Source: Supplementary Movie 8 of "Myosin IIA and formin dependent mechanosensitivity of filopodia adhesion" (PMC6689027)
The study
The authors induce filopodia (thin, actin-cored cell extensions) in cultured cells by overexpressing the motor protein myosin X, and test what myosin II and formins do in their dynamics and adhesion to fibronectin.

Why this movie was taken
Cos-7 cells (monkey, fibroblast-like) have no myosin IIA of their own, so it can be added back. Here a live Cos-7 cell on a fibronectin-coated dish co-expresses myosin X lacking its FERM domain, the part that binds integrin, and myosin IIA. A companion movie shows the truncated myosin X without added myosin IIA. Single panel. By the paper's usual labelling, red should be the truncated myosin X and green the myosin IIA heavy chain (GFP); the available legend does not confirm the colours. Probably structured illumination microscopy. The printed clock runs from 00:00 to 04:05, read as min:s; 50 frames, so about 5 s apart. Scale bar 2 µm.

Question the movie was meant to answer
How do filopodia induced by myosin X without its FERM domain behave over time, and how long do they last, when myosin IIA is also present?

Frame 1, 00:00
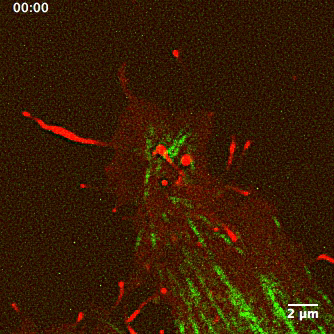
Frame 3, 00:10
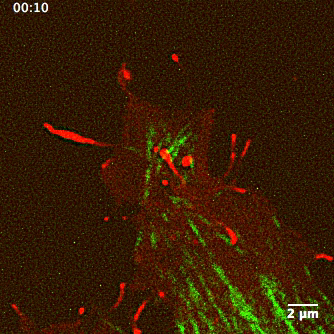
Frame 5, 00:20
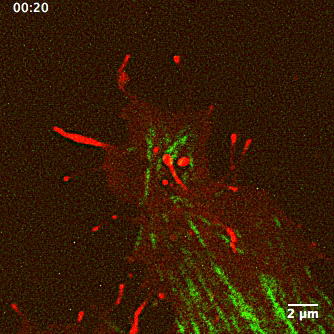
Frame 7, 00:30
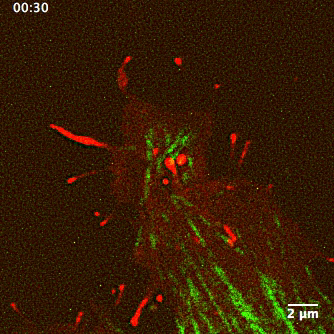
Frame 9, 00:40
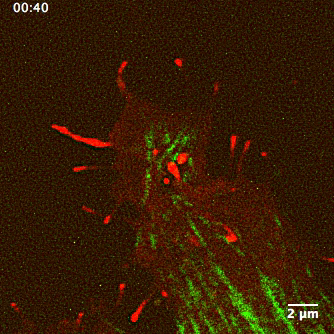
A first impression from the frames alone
A faint myosin IIA line in register with the longest filopodium's root appears around both episodes of inward motion. Seen: a faint myosin IIA streak continues the filopodium's line into the lobe at about 00:05-00:30, while the filopodium retracts and its load slides inward. It then fades. A thin line is visible again at about 01:35-01:55, running from the visible shaft toward the upright streak, just before the motor load spreads inward again (about 01:50-02:05 onward). Later, while sliding continues slowly, the line is hard to see. Known: myosin II can pull rearward on actin that continues into filopodial roots. Inference: transient myosin IIA loading of the root could start inward sliding. This qualifies the earlier conclusion that no filopodial event matched a myosin IIA change. The signal is near noise, there are only two coincidences, and sliding also continued without the line at 00:40.

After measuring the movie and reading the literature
Faint myosin IIA strand in a filopodium's neck
In one cell, a faint strand of the contractile motor myosin IIA really lies in the neck of the longest filopodium for nearly three minutes and its later part shifts into the cell, but it does not appear only around the filopodium's inward movements and was not shown to trigger them.

The claim that myosin IIA loading might start the inward sliding did not survive the one timing test possible here, and the tests that would settle it (many filopodia, raw data, acute inhibition) cannot be run on this movie. Green level and inward load speed are no better related than circularly shifted traces at leads of 0-30 s.

The faint line itself is real. It is brighter than 2,000 random lines in the lobe. Chosen in odd frames and read in even ones, it gives 35-42 counts in all six windows of frames 1-34, against 21-27 in 18 control boxes. It is not red leaking into green, which adds only 3-4 counts even where red saturates.

The two-appearance description is wrong. The strand persists to about frame 34 with a dip near frames 12-14, and is strongest around frames 15-25, while the myosin X load stands still. From frame 15 the signal shifts inward: about 20 nm/s in frames 15-28 and 10 nm/s in frames 19-32, fitting better than a static strand, although only marginally over frames 15-32. It merges with the upright streak while the lobe edge withdraws at about 12 nm/s. In frames 1-14, when the load first moves inward at up to 40 nm/s, the strand does not clearly move; the best fit is slightly outward.

A strand is clear at 2 of roughly 10 filopodia in this cell. The second, at the upper left, runs inward at about 25 nm/s while its tip moves about 0.2 um. Of three other movies opened with tagged myosin II, one shows a clear neck strand; it extends outward without later inward movement of myosin X. Strand followed by sliding is thus one episode in one filopodium, with two counterexamples.

The best reading is myosin IIA filaments on the neck's actin bundle, drawn into the contractile network late in the movie. Actin is not labelled, so transport with actin, riding on the lobe edge and turnover cannot be separated, and force and cause are untested.

The paper pictures myosin IIA inside a Cos-7 filopodium (Fig. 1e), counts such filaments as associated and plots lifetimes (Fig. 2), but in the passages read does not follow one strand against sliding. The nearest other paper opened, PMC2910478, already describes myosin II joining filopodial bases, spreading tipward and moving rearward as arcs, independent of filopodial motion. What remains is one more example in a different cell and construct.

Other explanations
1. Transient loading STARTS sliding (first reader): about 7%. The needed tests (many filopodia in raw data; acute myosin II inhibition or local activation) cannot be run here; the one that can, lagged timing, came out against. For: the second inward phase (f24-36) follows the green maximum, and the paper's model has myosin II pulling the core. Against: continuous strand; 50 s maximum without sliding; p at least 0.12; neighbour's strand runs inward while its tip moves about 0.2 um; Movie 3 gains neck myosin IIA with no inward red movement. A permissive pull is not excluded.
2. The strand merely rides on the collapsing lobe edge, not on filopodial actin: about 30%. For: edge 12 nm/s vs strand 10-20. Not separable without actin.
3. Turnover or stepwise assembly mimics movement: about 20-30%; 5 s frames and faint signal do not exclude it.
4. Noise, bleed-through or codec: under 3%. The stripes inside the saturated shaft are such an artefact.
5. Bleaching or focus removes the strand: under 7%. Stress-fibre green falls about 25-30% by f49.

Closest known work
Nearest: PMC2910478 (opened). B16F1 cells: myosin II joins the base of lateral filopodia, spreads toward their tips, and decorated filopodia move rearward as arcs; association does not depend on filopodial motion. Left as new here: only the instance, a myosin X delta-FERM filopodium on fibronectin in Cos-7.
PMC6689027 (source, opened): same cells, myosin IIA at and inside the base; no single-strand time course.
PMC3396643 (opened passages): NMII filaments form early on filopodial roots and concave arcs, distal bundle unlabelled; REF52 after blebbistatin washout.
PMC4167701 (opened passages): myosin-dependent lamellipodial cycles mature filopodial shaft adhesions; related only.

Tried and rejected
Noise: rejected by random lines and split-half. Bleed-through: rejected for the strand, accepted for the striped shaft pattern. Lagged correlation: not significant; larger leads (r 0.55 at 40 s) rest on slow drift in one trace and were not used. Inward motion throughout: rejected for f1-14. Automatic outermost-green detection failed, triggered by the saturated load edge near x 91. The by-eye 45-50 nm/s estimate for the outermost strand was not confirmed by the fits and is withdrawn. Track controls are raised to 40-43 by a hot pixel in two bands; the clean band is 33.

